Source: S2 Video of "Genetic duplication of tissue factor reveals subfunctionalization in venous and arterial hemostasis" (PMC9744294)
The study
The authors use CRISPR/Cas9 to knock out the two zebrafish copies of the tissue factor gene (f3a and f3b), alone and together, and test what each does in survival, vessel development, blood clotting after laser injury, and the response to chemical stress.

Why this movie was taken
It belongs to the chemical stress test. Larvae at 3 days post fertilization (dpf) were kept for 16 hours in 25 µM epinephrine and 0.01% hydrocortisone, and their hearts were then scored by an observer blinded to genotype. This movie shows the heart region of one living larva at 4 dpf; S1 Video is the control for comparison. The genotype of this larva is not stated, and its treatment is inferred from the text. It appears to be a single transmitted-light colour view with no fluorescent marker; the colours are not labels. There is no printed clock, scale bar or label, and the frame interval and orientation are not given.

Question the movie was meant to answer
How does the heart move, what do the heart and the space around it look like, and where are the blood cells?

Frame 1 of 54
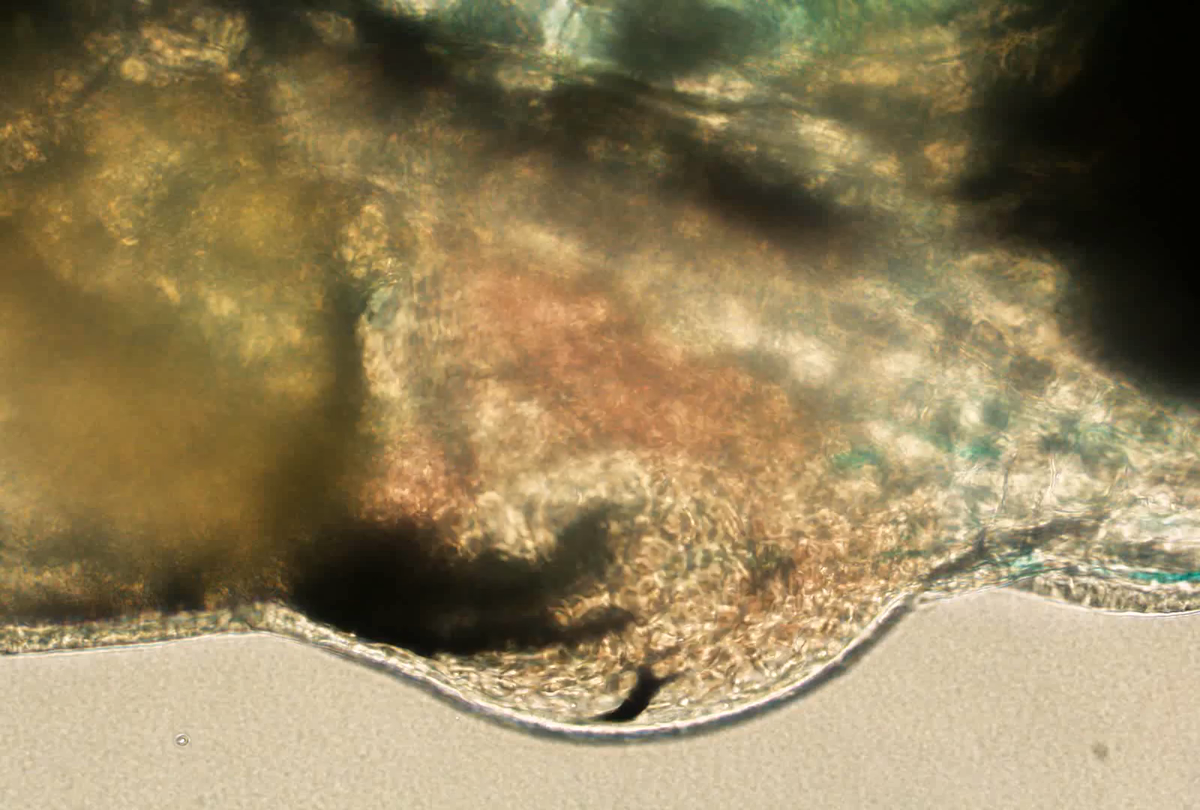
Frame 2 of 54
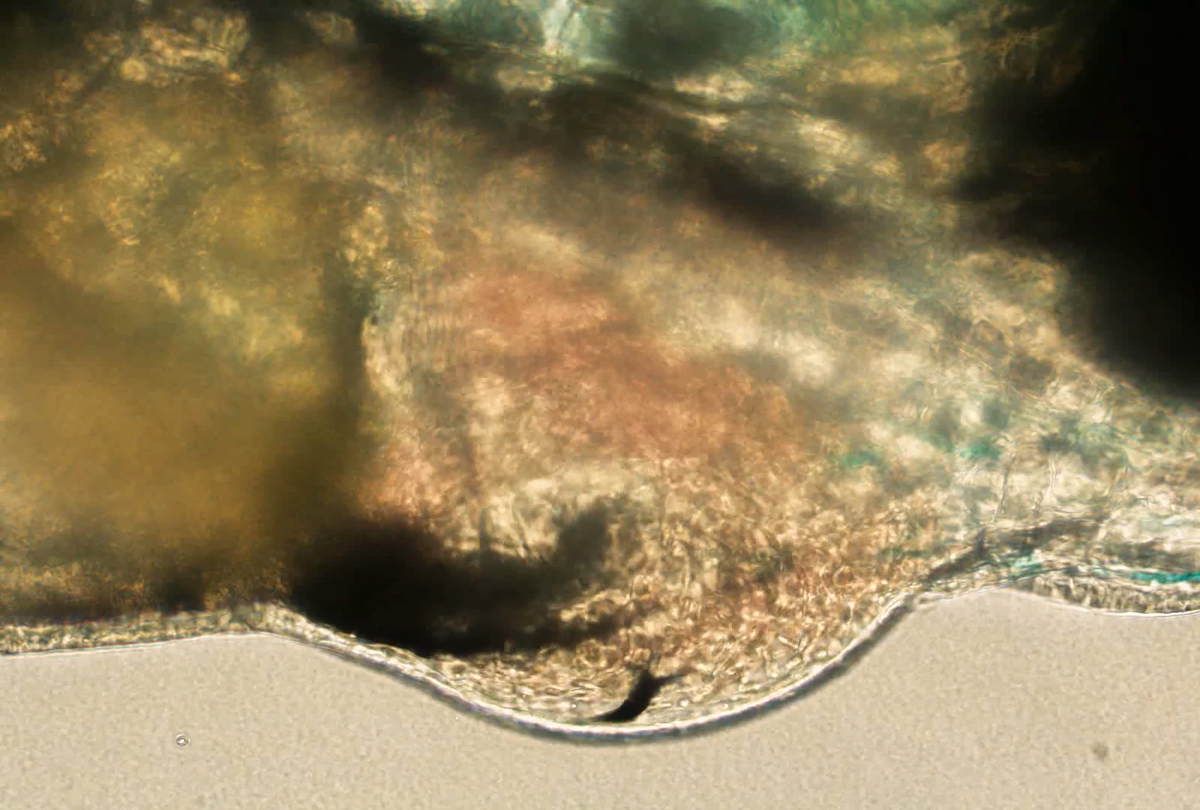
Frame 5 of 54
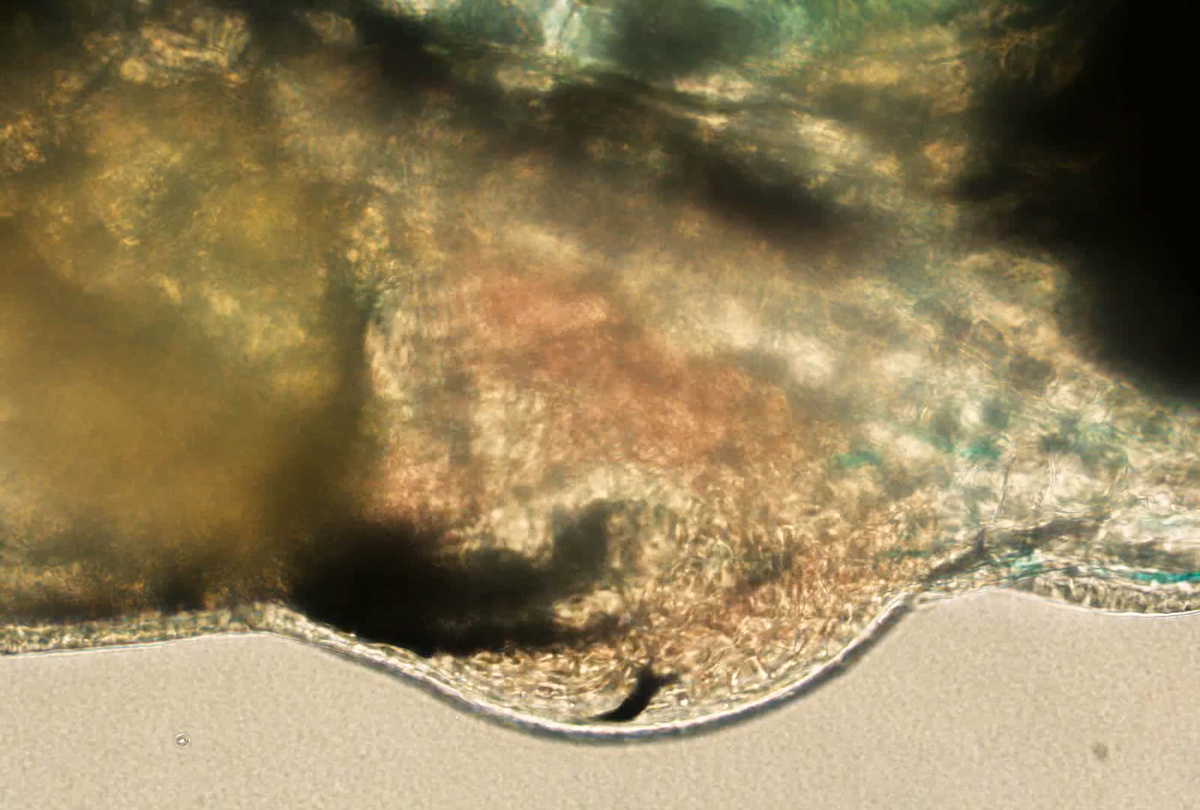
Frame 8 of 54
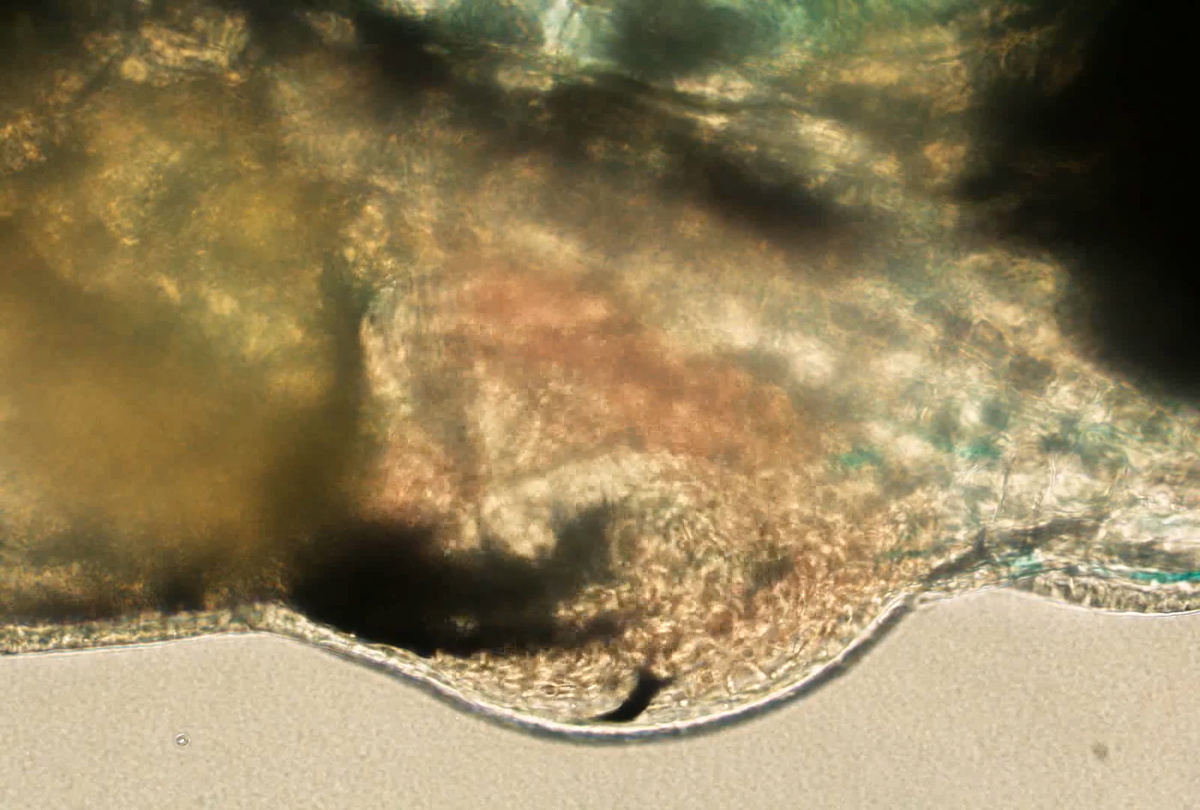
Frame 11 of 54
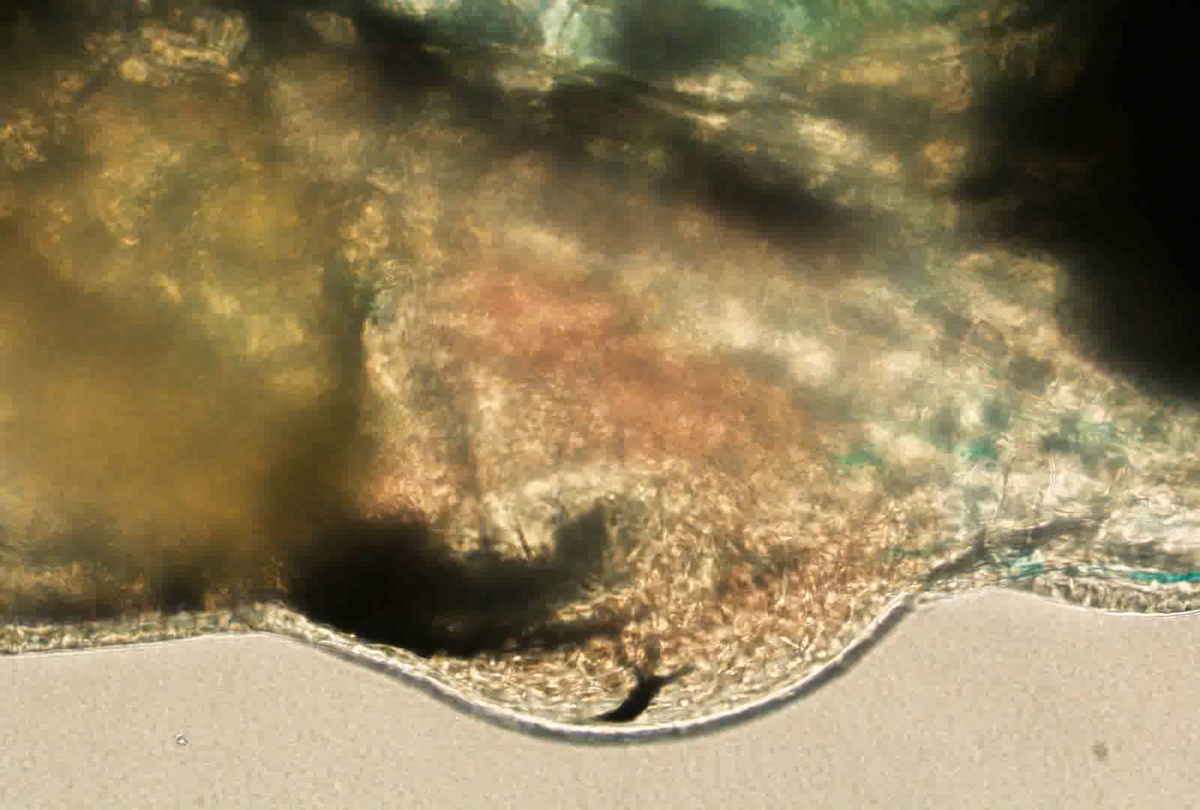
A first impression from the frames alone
Densely crowded red-cell-like bodies stay fluid: each beat rocks them and a few beats mix them. Oval bodies fill the space almost to the body wall. They run headward together with each push and return in recovery. After one beat they lie near their old places, but after several beats the pattern no longer matches. The whole region is therefore not one rigid clot. If these cells have bled into the sac, tissue factor in heart muscle and around vessels should promote clotting, so the lack of a solid mass needs explaining. Defective clotting, clot breakdown, dilution or constant mechanical rocking could each do it. A dilated chamber full of cells is the main alternative.

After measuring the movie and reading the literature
Blood around larval heart is not solid
In one larva from a chemical stress test, the crowded blood cells around the heart rock with each beat and their pattern is lost within about four beats, except for a few objects at the outer wall, so the mass is not one rigid clot, although true mixing of neighbours was not shown.

This movie cannot show clotting, lining or genotype: there is no fibrin label, no marker of the heart or sac wall, no second affected larva. The one available test of mixing, how far neighbours separate, did not show it. What follows concerns one larva and about six beats.

Crowded oval bodies fill the bulge almost to the skin and are redder than jaw or background. Near the ventral headward wall they move headward for two or three frames and return over four or five. Return to place after one beat is a wall effect: it holds in 12 of 13 tiles near the wall, 7 of 15 farther in, and only 6 of 52 deep tiles. The first reader stated it too widely.

The loss of pattern is firm. After four beats 79 of 80 tiles no longer match, and after five none do. Tissue at the yolk border, which also beats, does not decline: 15, 12, 12 and 15 of 24 tiles match after one, two, four and five beats. Allowing for drift does not rescue the cells. One rigid or purely elastic clot is therefore excluded.

Two results count against calling the whole pool fluid and mixed. A rosette of rods and a single rod beside the wall can be followed to the end of the movie, though I chose them because they persisted. And near-wall neighbours that can still be matched separate by only 1.0-1.4 pixels over one to three beats. As the matchable pairs fall from 370 to 15 this is a biased sample, but tumbling or motion out of focus could explain much of the loss.

The authors show this field as 'Severe Tamponade', with red cells in the pericardial space, and the control larva has no such mass. I accept that for the wall zone; deep tiles behave no differently from areas that look like through-flow, and a chamber there is not excluded.

Why there is no solid mass is untested. Defective clotting is the simplest answer: tamponade was scored in about 57% of larvae without tissue factor and 48% without prothrombin, against 1-7% of the other groups (read by eye). Prothrombin mutants already show bleeding round the heart, and cells moving in the beating pericardial space are known. What remains new is a measured loss of pattern in one pool of blood and a few lasting objects at its wall. Labelled fibrinogen in genotyped larvae would test whether that wall layer is clot.

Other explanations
1. Dilated chamber full of cells (0.12 for much of the mass). For: no lining marker; the paper also reports cardiomegaly; deep tiles return no better (6 of 52) than areas that look like through-flow (sinus residual 0.03, red chamber 0.17), and some deep tiles may lie on the heart itself. Against: cells near the wall return each beat (12 of 13 tiles) and lie next to the skin; the authors call them pericardial.
2. Soft gel or partial clot that yields under the beat (0.2). For: two wall objects persist for at least four beats; small relative displacement of matched near-wall neighbours (median 1.0-1.4 px). Against: by 4 beats only 1 of 13 near-wall tiles keeps its pattern.
3. Tumbling or out-of-plane motion without neighbour exchange (0.3 as main cause of the loss near the wall). For: same small relative displacement; one optical plane. Against: the matched pairs are a shrinking, biased sample (370, 97, then 15).
4. Clot breakdown, dilution or mechanical defibrination as cause (0.15 together). Not tested; dense packing argues weakly against dilution.
5. Imaging artefact (0.05). Compression blocks and a non-integer beat exist, but seam tiles do not decline over the same lags (15, 12, 12, 15 of 24) .

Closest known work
Nearest: PMC9744294 (opened; source). Same larva and same cells, called tamponade. Left as new: only the measured loss of pattern in this pool and the few persistent objects at the wall.
PMC7055286 (opened, passages; prothrombin deletion): abstract says mutants cannot form occlusive thrombi; histology shows bleeds around the heart. Same kind of bleeding with defective clotting; later age, fixed tissue, no motion.
PMC3787019 (opened, passages; fibrinogen knockdown): haemorrhage at 3 dpf, mainly intracranial; supplies an Fgb-eGFP reporter that could test fibrin here.
PMC4048602 (opened, passages): free proepicardial cells and clusters moving in the pericardial space of the beating heart, and discussion of pericardial fluid advection. Same cavity; different, sparse cells.
PMC4364155 (opened, passages): fibrinogen is among pericardial fluid proteins; no help found on clotting there.

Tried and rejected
Claim that the cells are shown to mix: withdrawn after the neighbour test. Claim that all cells return after one beat: narrowed to the wall zone. Use of one-beat return to place the whole pool outside the heart: narrowed, since deep tiles do not return. Summed frame-to-frame displacement as net flow: rejected; match quality drops at the fast push, and the sum (-25 px) disagrees with beat-matched drift (median +1 px/beat headward). Raw correlation alone: inflated by stationary skin, so the temporal mean was removed. Static jaw residual as control: only noise remains (0.26, 0.04, 0.02, 0.18, 0.45), so the moving seam was used. S1 as control for mixing: it has no cell mass; its heart wall keeps 0.85 to 0.83 over five beats, but its beat is a whole 10 frames, which favours it. Searches for unclotted pericardial blood returned nothing on this point.

